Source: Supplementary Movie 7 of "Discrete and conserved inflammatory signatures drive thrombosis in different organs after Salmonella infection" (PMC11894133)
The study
The authors infect mice with an attenuated Salmonella Typhimurium strain and ask which blood and immune cells, and which inflammatory signals, are involved in clot formation in the spleen and the liver. They combine stained tissue sections, flow cytometry and intravital microscopy.

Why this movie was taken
It is the non-infected control for liver imaging, to be compared with livers of infected mice. The liver of an anaesthetised C57BL/6 mouse was imaged live on an inverted Leica SP8 microscope; labelled antibodies were injected intravenously 30 min before imaging. Red is CD49b (used here to show platelets), blue is Ly6G (neutrophils), grey/white is F4/80 (monocytic cells and macrophages). The legend does not say what the green background is. Single panel, 116 frames; the printed clock runs from 0 to 6 min 15 s, so about 3.3 s per frame if evenly spaced. Scale bar 74.3 µm.

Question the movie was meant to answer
Without infection, how many of each labelled cell type are seen in the liver, what shapes do they have, and how do they move or contact one another over several minutes?

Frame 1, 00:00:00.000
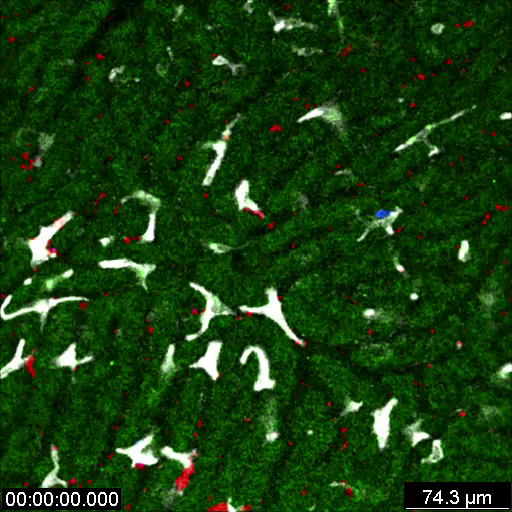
The liver's resident macrophages, the Kupffer cells, are spread through the sinusoids, the narrow capillaries between plates of hepatocytes. Several dozen F4/80-positive bodies are in view, many of them branched, forked or hooked and tens of micrometres long, as expected of cells anchored to vessel walls and reaching along or across the channels. The rounder, fainter ones are probably cells cut by the optical plane, though some could be monocytes. The unspecified background is probably hepatocyte autofluorescence, with sinusoids as its darker seams.

In other work, Kupffer cells filter slow portal and arterial blood, capturing bacteria and worn cells, while platelets touch them briefly and move on. Infection can turn such contacts into neutrophil recruitment and clotting; this uninfected liver sets the baseline.

That baseline looks quiet. CD49b appears mostly as scattered specks of a few micrometres, consistent with single platelets or very small groups. A few larger patches lie against macrophages low in the field; they may be small platelet aggregates or NK cells, which also carry CD49b. Only one clear Ly6G-positive neutrophil is present, overlapping a branched macrophage. No large clot occupies the field. One frame cannot tell adhesion from passing contact, so the coming minutes must show which platelets stay.

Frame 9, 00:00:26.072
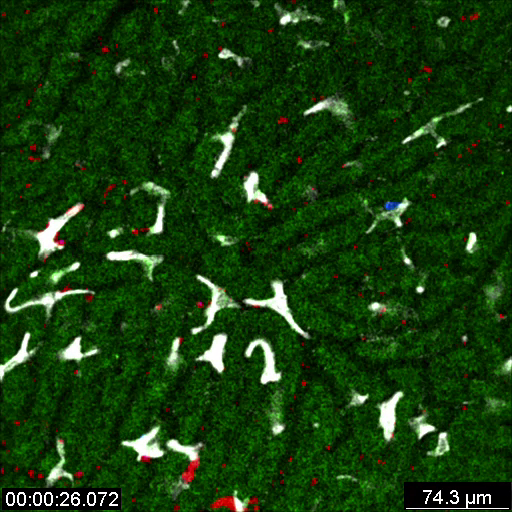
The CD49b population now separates into bodies that pass and bodies that stay. Of roughly 120 specks at the start, more than half have no counterpart at the same place in the next scan, as expected of single platelets carried by blood. About a third keep their place for nearly all 26 s. Some of these lie against Kupffer cells: a short row at the foot of a hooked cell, a cluster on the tip of a stubby one, and the large patches low in the field. Others sit 10 µm or more from any bright macrophage. These are held, or at least slowed, but they do not clearly grow, so the contacts are not building into clots.

One elongated patch, about 15 µm long beside a macrophage at the left edge, narrows over 10 s. At 13 s only a thin streak remains, about 20 µm further along the sinusoid, and by 16 s that is gone too. It probably detached and was carried off; a small platelet aggregate or an NK cell would both fit.

The Kupffer cells keep their shapes, and the neutrophil stays on its macrophage. Their common small displacement is tissue drift, not migration.

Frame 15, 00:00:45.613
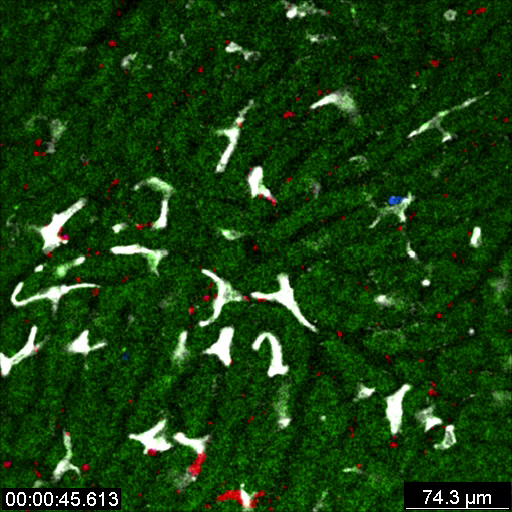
Contact with a Kupffer cell is again proving reversible. The CD49b signal coating one arm of the branched macrophage near the left edge persists to about 36 s, reaching just past the tip, then fades and is gone by 45 s. A CD49b cluster lies just beyond the tip at 39 s and may be the same body released into the sinusoid, but the sampling is too coarse to trace it.

Other contacts hold: the groups on the hooked and stubby cells, a speck beside the left of the two central macrophages, and a short row in the gap between that pair. This row looks slightly fuller now, but passing platelets could account for that. The lower patches have not clearly grown; tissue drift simply brings more of the lowest one into view.

The neutrophil has stayed on its macrophage for 45 s, so it is probably adherent. A faint Ly6G speck seen only now is too small and brief to count as a second neutrophil.

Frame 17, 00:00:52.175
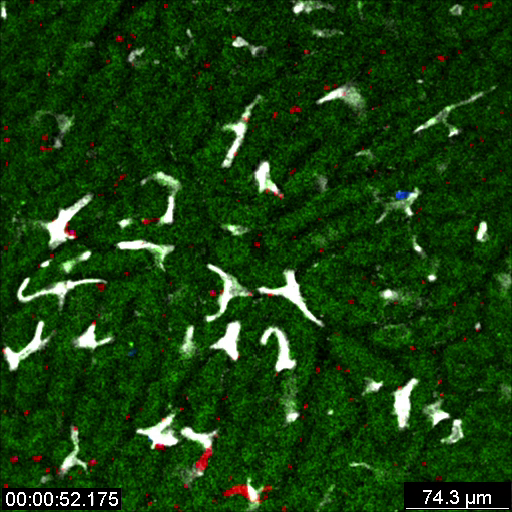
Platelet turnover continues around fixed Kupffer cells, and the gap between the two central macrophages now helps separate passing from holding. The CD49b row there thins within about 3 s to one or two small specks, so its earlier fullness was probably passing or loosely held platelets, not the start of a clot. A speck below the foot of a large macrophage on the right also goes, while a new one appears on the tip of a small macrophage at left.

The speck beside the left central cell stays, as do those on the hooked and stubby cells, and the large lower patches do not clearly grow. Some held specks also give Ly6G-channel signal; platelet–neutrophil material, captured debris or spectral overlap could explain this.

I earlier called the faint Ly6G speck brief, but it persists here and moves only with the tissue. It may be the edge of a stationary neutrophil, a fragment or autofluorescence. The clear neutrophil remains on its macrophage.

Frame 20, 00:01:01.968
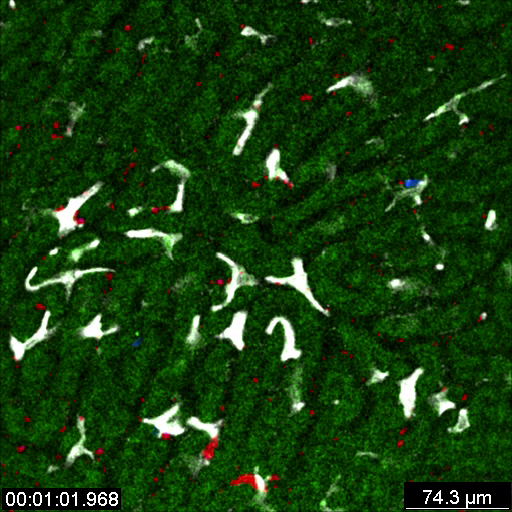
Platelets go on sampling the Kupffer cells without building a clot. The speck newly seen on the tip of the small left macrophage is gone within about 3 s, and the one at the edge of the left central cell fades just as fast. Meanwhile, CD49b signal appears along the opposite flank of the branched macrophage that already held a speck, and is still there at the end, so some sites gain platelets as others lose them.

The longer-lived groups on the hooked and stubby cells, beside the left central cell, under the tip of the curved macrophage's arm and low in the field all remain. A small CD49b body has also arrived just beyond the arm tip of the forked lower-left macrophage at about 55 s, and is still there at the end.

The neutrophil remains on its macrophage. A CD49b speck lies beside it in the last few seconds, too briefly to show adhesion. The faint Ly6G body again moves only with the tissue and is now slightly clearer, favouring something stationary, possibly part of a second neutrophil. Another dim Ly6G signal begins to show at the edge of the macrophage beside the long-lived lower patch.

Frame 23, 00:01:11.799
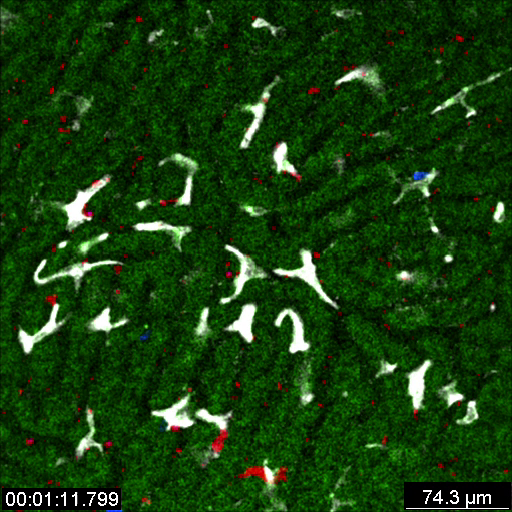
Platelet contacts keep forming and breaking on unchanged Kupffer cells. On the branched macrophage near the left edge, the CD49b signal along its outer flank has gone while signal appears on its upper arm. Only the speck in its crook stays, so most of this coating was probably transient. Single specks also appear beside both central macrophages at the end, too late to judge adhesion.

The CD49b speck beside the clear neutrophil is already gone, so that contact was a brief pass, while the neutrophil stays on its macrophage. The body at the forked macrophage's arm tip more than doubles in area between 1 min 5 s and the end, which makes it too large for a single platelet: a small group is gathering there, or an NK cell is coming into the plane. One lobe of the lowest large patch also looks broader from 1 min 9 s, but two scans do not establish growth.

The faint Ly6G body still moves only with the tissue, and the second dim one is now clearer beside its macrophage. New Ly6G signal at the lower border may be another neutrophil, probably brought into view by the upward tissue drift rather than recruited.

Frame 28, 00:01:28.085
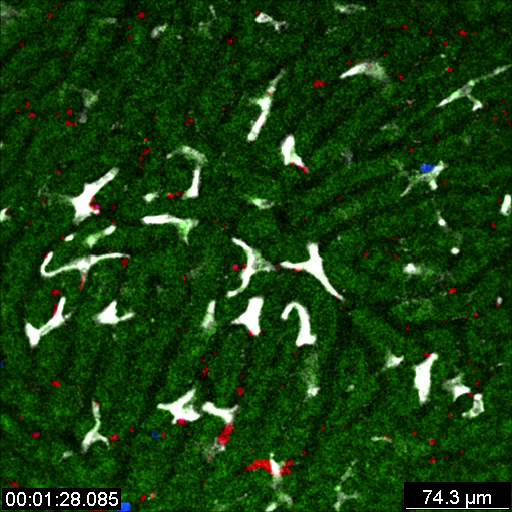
The clearest change is in the neutrophils. The faint Ly6G body I had called stationary slips about 7 µm against the tissue between 1 min 12 s and 1 min 21 s, then is gone by the next scan. Over nearly the same seconds the second dim body moves off its macrophage in the same direction, about 15 µm in 16 s. Both were probably loosely held neutrophils sliding along their sinusoids, although a focus shift could add to a movement they share. A further Ly6G body appears about 60 µm away beside a branched macrophage at 1 min 25 s for one scan only. It could be the first cell carried off by blood, but the sampling cannot prove it. The clear neutrophil remains on its macrophage, while the one at the lower border comes further into view with drift.

Platelet contact stays reversible. CD49b on the upper arm of the left branched macrophage shifts to the tip at 1 min 25 s and is gone at 1 min 28 s, but persists along an arm of the right central cell from 1 min 15 s. The groups on the hooked and stubby cells and the body at the forked macrophage's tip hold. The lowest patch keeps its broader lobe without building a clot.

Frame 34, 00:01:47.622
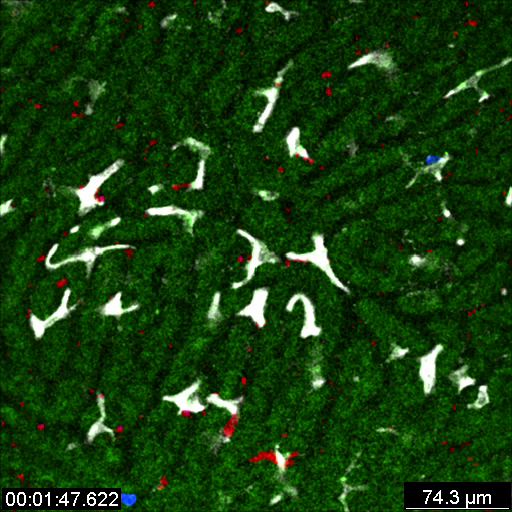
Blood flow through the sinusoids seems unobstructed: CD49b specks between the macrophages are replaced from scan to scan, sometimes strung along one sinusoid, as expected of passing platelets. A held minority persists. The thin CD49b coating along the right central cell's arm has now lasted over 30 s, so it is probably adherent, but it has not thickened into a clot. A neighbouring macrophage's foot loses its speck within seconds, and the CD49b signal on an arm of the lower-left macrophage also goes, while the body just beyond the tip stays.

Several specks with both CD49b and Ly6G signal hold their places beside macrophages, favouring captured material over passing platelets, though spectral overlap remains possible. The broader lobe of the lowest patch has lasted since 1 min 9 s, at nearly twice its earlier area, so it was not a flicker. It adds little more, and the neighbouring patch is slowly dwindling, so neither is expanding into a clot.

The neutrophil on its macrophage and the one at the lower border move only with the tissue. The dimmer Ly6G body that had slid off its macrophage is gone by the next scan, so it was not firmly held in the plane.

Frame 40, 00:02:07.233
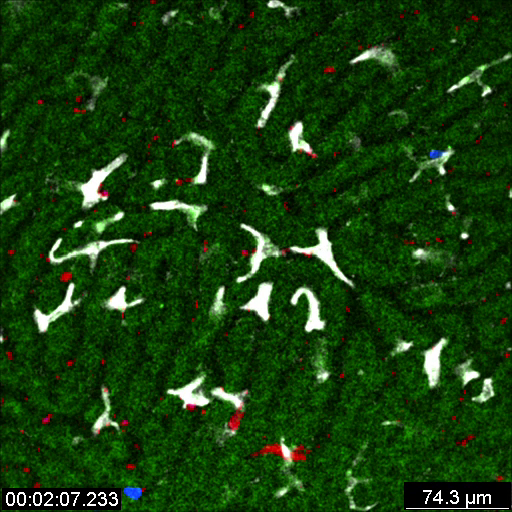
Brief Ly6G contacts again contrast with the two settled neutrophils. A Ly6G body lies against the small branched macrophage at lower left at about 1 min 51 s and 54 s, then is gone. At 57 s, a similar body is at the foot of another macrophage roughly 100 µm away, for a single scan. Blood flow could carry one neutrophil that far in 3 s, but these may be two cells or fragments. Neither contact lasts, and no neutrophils accumulate around these macrophages.

The CD49b coating on the right central cell's arm loses the loose group near its tip after 1 min 51 s but otherwise stays, so this is still a favoured adhesion site. On the left branched macrophage, a CD49b speck at the arm tip at 1 min 54 s becomes a streak reaching past it at 57 s, is a separate speck beyond the tip by 2 min 1 s, then is gone. Platelets or a cell probably slid along the arm and let go.

The body at the forked macrophage's tip is at its largest, about 7 µm across. CD49b is also held in sinusoids away from any bright macrophage, so retention may not require a visible Kupffer cell. The specks carrying both signals hold, and the lowest patch keeps its broad lobe.

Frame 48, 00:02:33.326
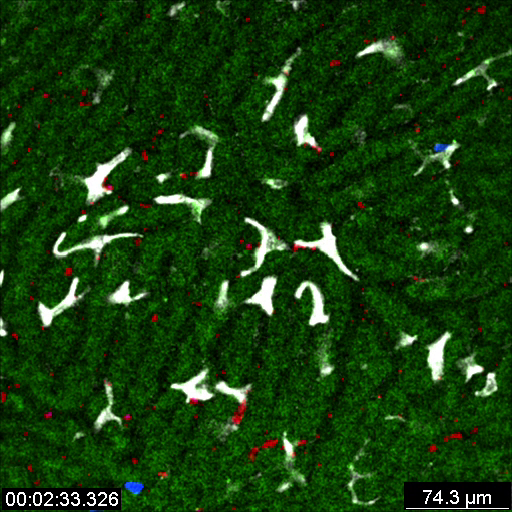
The large CD49b-positive body around the lowest macrophage is now being reshaped, the first clear change in one of the long-lived patches. Until about 2 min 20 s it flanks the macrophage on both sides. The part on one side then dwindles, with one brief refilling near 2 min 30 s, while the other draws out from about 21 to 27 µm long and, by the end, is split in two. A loose platelet aggregate giving way under flow would fit, as would a crawling NK cell changing shape; a small focus shift could exaggerate the loss. Either way, it is not consolidating into a clot. Its neighbour patch remains, though at under two-thirds of its starting area.

A new CD49b body appears in a sinusoid at lower right at 2 min 17 s and, from 2 min 20 s, rests nearby as a small round body.

On the right central cell's arm, the CD49b coating parts into two specks, then fills in again from about 2 min 30 s, reaching the tip, which supports platelet exchange at a favoured site. The specks carrying both signals and those held away from any bright macrophage stay put.

Both settled neutrophils keep their places, with no brief Ly6G contacts seen. A Ly6G sliver at the lower border probably arrived with tissue drift.

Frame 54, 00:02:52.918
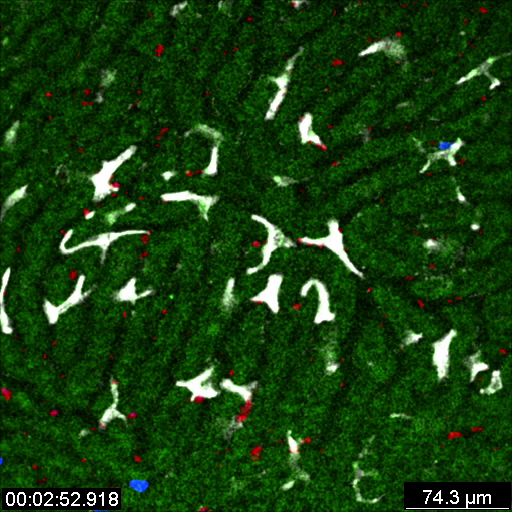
The CD49b-positive body beside the lowest macrophage finishes pulling apart from it. The drawn-out part briefly rejoins at 2 min 37 s, is in two pieces by 2 min 40 s, and by 46 s leaves one compact body roughly 8 to 10 µm across, clear of the macrophage. Its far end barely moved apart from tissue drift, so the near end was retracted or lost. A leukocyte-sized, rounded remnant leans me toward an NK cell withdrawing its trailing part, but a platelet aggregate that shed one piece remains possible. A third possibility comes from other work, where Kupffer cells tore trailing pieces off crawling antibody-coated NKT cells (PMC5585239); these cells too carry injected antibody. The small CD49b group on the macrophage's other side holds, while the neighbouring patch has shrunk to little over half its starting area.

On the right central cell's arm, the CD49b coating thickens near the tip at 43 s, then drops to separate specks by 46 s. Platelet binding there is again partial and short-lived. The group on the hooked cell and the specks carrying both signals stay put.

Both settled neutrophils remain in place. A Ly6G edge flickers at the left border from 2 min 43 s and shows in the last two scans; drift into view or a passing cell could explain it.

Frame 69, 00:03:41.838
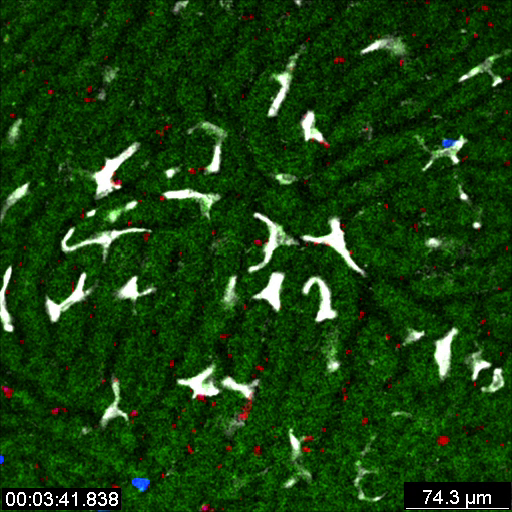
Some CD49b-positive bodies are now moving or changing shape against Kupffer cells that stay fixed. The one at the arm tip of the forked lower-left macrophage stretches along the arm from 2 min 56 s, to about 15 µm, and stays there until 3 min 9 s; from 3 min 16 s only a thin, broken line is left. A crawling NK cell would fit, as would platelets held in turn along the arm. At lower right, away from bright macrophages, the sinusoid is almost clear from 2 min 56 s. A new body appears at 3 min 29 s, lengthens to about 13 µm and is rounded, about 8 µm across, at the end, which again suggests a leukocyte.

A third body, 6 to 9 µm long, settles from 3 min 9 s in the sinusoid by the arm tip of the macrophage that carries the long-lived lower patch. The compact body below that patch has shrunk, and the patch looks broken in the last scan, so none is building a clot. Elsewhere specks turn over, while those on the hooked cell, left central macrophage and stubby cell hold.

Both settled neutrophils stay. The Ly6G edge at the left border also persists, favouring a third stationary neutrophil over a passing one.

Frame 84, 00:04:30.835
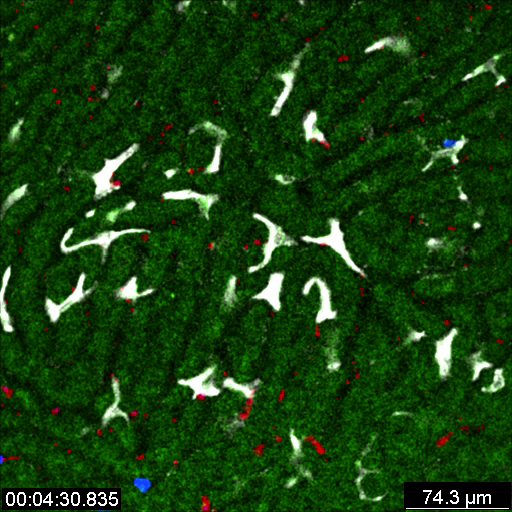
The larger CD49b-positive bodies near the lowest macrophage and at lower right keep changing shape while staying in place, which suits NK cells better than accumulating platelets. The body at lower right lengthens gradually, from about 8 to 13 µm by 4 min 1 s and 16 µm at 4 min 14 s, then stays elongated but gets smaller. Beside the lowest macrophage, a new compact body about 7 µm across arrives at 4 min 24 s, and by the end it has elongated to join a small held piece in a streak about 18 µm long. An NK cell coming into the plane or newly caught platelets could both explain this.

The neighbouring patch is continuous again by 3 min 48 s, so the break I noted was brief, though the patch stays reduced.

Small platelets still exchange. A fine branching CD49b string in a sinusoid away from bright macrophages thins, refills near 4 min 21 s, then shrinks, while the right central cell's coating falls to a speck. The usual held specks persist, and Kupffer cells are unchanged.

All three settled neutrophils remain. A CD49b body lies beside the left-border one from about 3 min 48 s and its signal overlaps it from 4 min 11 s, so this is longer than a passing contact.

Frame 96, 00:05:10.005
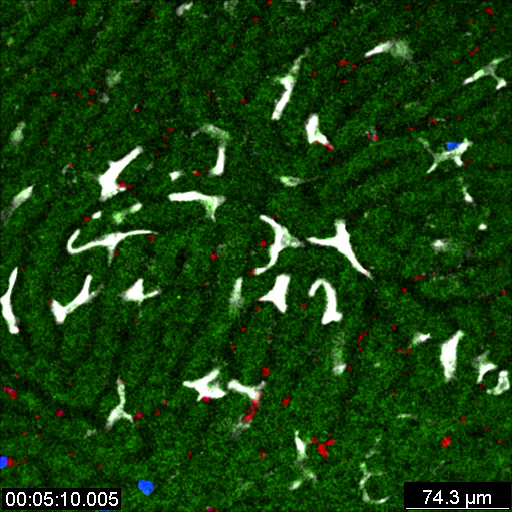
The CD49b-positive bodies in the lower sinusoids now come and go as well as change shape. The lower-right body shrinks and is lost by 4 min 54 s. An elongated body, about 13 µm long, then enters from further along the sinusoid at 5 min and is followed by a rounded one at the old site by 5 min 7 s, about 17 µm on. A returning or newly arriving cell would fit, but that is far too fast for crawling, so blood probably moved it if it is one cell.

Two small bodies lie on either side of the macrophage that carries the long-lived lower patch. One, by its arm tip, fills again from about 4 min 44 s; the other, off its flank, disappears for two scans and is back by 4 min 41 s. Both keep their places, and neither grows.

The body beside the lowest macrophage changes from a single streak to a branched, then compact, lobed shape over about 40 s while staying put. That suits an NK cell, though platelets joining and leaving could look similar.

Small platelets keep turning over, while specks on the hooked, stubby and left central cells hold. Kupffer cells keep their shapes. All three neutrophils stay; the left-border one is fuller because of drift and still has the CD49b body against it.

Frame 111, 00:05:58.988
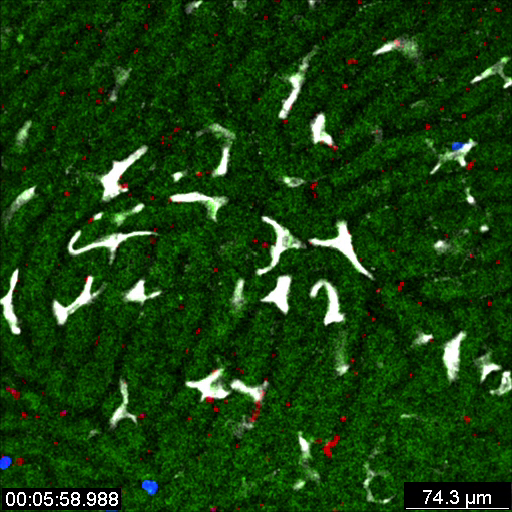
Circulating neutrophils still pass through this liver without being recruited. A small Ly6G-positive body shows in a left-hand sinusoid at 5 min 17 s, two larger ones far apart at 5 min 20 s, and one further along at 5 min 23 s; all are gone by 5 min 26 s. The left-hand sightings could be one cell speeding up, but may be several. The three settled neutrophils stay. CD49b signal overlaps the left-border one from 5 min 13 s to 5 min 49 s, then is absent, while a separate CD49b body stays a few micrometres off, so the contact is prolonged but not constant.

Even the longer CD49b contacts now prove reversible. The lower-right body vanishes between 5 min 20 s and 23 s; a smaller, rounder one appears about 20 µm along at 26 s and stays, so the first may have slipped along the sinusoid. Both small bodies near the long-lived lower patch have gone or shrunk to specks by the end, so neither had settled. The one beside the lowest macrophage stays and lengthens again, to nearly 20 µm, without becoming a clot.

Platelets briefly fill the gap between the central macrophages at 5 min 52 s, then almost clear by the end. Specks on the hooked, stubby and left central cells hold, on unchanged Kupffer cells.

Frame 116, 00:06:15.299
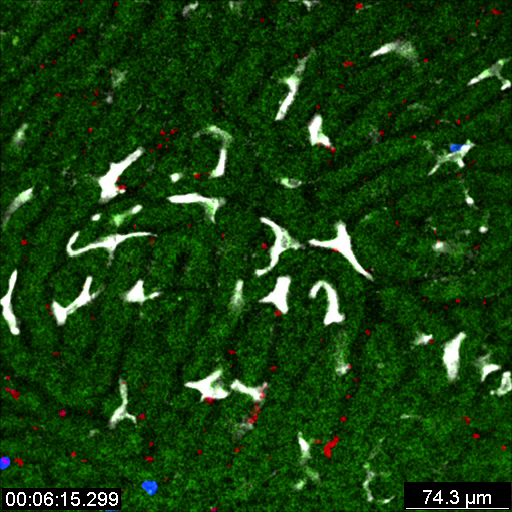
The uninfected liver ends as it began: platelets sample fixed Kupffer cells, and neutrophils pass without gathering. A Ly6G-positive body touches the foot of the macrophage below the left central cell for one scan at about 6 min 5 s, then is gone, probably a circulating neutrophil. By the foot of the macrophage that carries the first neutrophil, the CD49b signal drops within about 3 s to the small speck usually held there.

The left-border neutrophil, one of three still settled, regains overlapping CD49b signal from 6 min 5 s to the end, and the separate CD49b body stays beside it. A platelet may have bound to it, but one lying above or below it in the optical section would look the same.

The body beside the lowest macrophage stays with little further reshaping, so this interval adds no support for a motile NK cell. Specks on the hooked, stubby and left central cells hold. Over six minutes, some platelet contacts persisted, but none visibly grew into a clot, and the Kupffer cells kept their shapes.

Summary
Kupffer cells, the liver's resident macrophages, stay fixed in the sinusoids while blood carries platelets past them. About 40 to 50 F4/80-positive bodies, many branched, kept their shapes from 0 to 6 min 15 s; they moved only with tissue drift of roughly 70 µm, mostly in the first two minutes. More than half of the CD49b-positive specks were gone by the next scan, which suggests open flow. About two dozen sites held CD49b for most of the time they were in view. Roughly half lay within 4 µm of a bright macrophage, notably on the hooked, stubby and left central cells; the rest lay further off. The right central cell's arm carried CD49b, repeatedly thinning and refilling, until about 4 min 40 s, then was almost bare.

The larger CD49b-positive bodies came, changed and went without sustained growth. The one around the lowest macrophage broadened on one side from 1 min 9 s, then broke apart between 2 min 20 s and 2 min 46 s; a new body arrived beside that macrophage at 4 min 24 s and stayed. One body gathered at the forked macrophage's arm tip from 55 s and stretched away along the arm at 2 min 56 s. The long-lived neighbouring patch lost more than half its area and about 70% of its signal, while most small held specks dimmed much less.

One neutrophil stayed on its macrophage throughout; two others, first seen largely through drift at the field's edges, also stayed. Two dim Ly6G-positive bodies slid along sinusoids at about 1 min 12 s to 1 min 28 s before they were lost, and others appeared only briefly.

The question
Partly answered. Each frame holds several dozen F4/80-positive cells, branched, hooked or compact, none visibly migrating. Settled neutrophils are few, roughly 8 to 11 µm across: one at 0 s, two from about 1 min 12 s and three from about 2 min 50 s, with a possible fourth cut by the lower border from about 2 min 17 s. The rise is explained mostly by drift, not recruitment. For comparison, the infected liver in Supplementary Movie 8 opens with about a dozen Ly6G-positive bodies in a field of similar size. CD49b-positive specks number in the dozens; most pass, some stay, and none visibly builds a clot (0 s, 1 min 2 s and 6 min 15 s).

Exact platelet counts, speeds and paths are not resolved at 3.3 s per frame in one optical plane. CD49b does not separate platelets from NK cells, and one field cannot represent all uninfected livers.

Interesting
First, large CD49b-positive bodies lengthened, rounded, split or vanished near the lowest macrophage, at the forked macrophage and at lower right, where the site emptied and refilled several times (2 min 17 s to 6 min). They may be conventional NK cells, the CD49b-positive kind that pass transiently through mouse liver (PMC7527534), or loose platelet groups. Some bodies may have been torn by Kupffer cells, as seen with antibody-coated NKT cells (PMC5585239). Confidence is moderate to low. Co-labelling with CD41 and NKp46, with faster z-stacks, would decide.

Second, CD49b-positive specks were held for six minutes both on and away from Kupffer cells, a few with Ly6G signal. These could be adhesion sites, captured debris or platelets opsonised by the injected antibody. Retention is fairly certain, its cause is not. Genetically labelled platelets, Fab fragments, Fc-receptor blockade and single-colour controls would test it.

Third, brief Ly6G-positive contacts, such as those at 1 min 51 s and 6 min 5 s, contrast with three settled neutrophils, one of which kept CD49b signal on or beside it from about 3 min 48 s. Neutrophils may sample Kupffer cells but need another signal to stay, perhaps from a bound platelet; differences in flow or focus could also explain it. Confidence is low. Faster volumetric imaging with a flow tracer, then integrin or CD44 blockade, would test this.

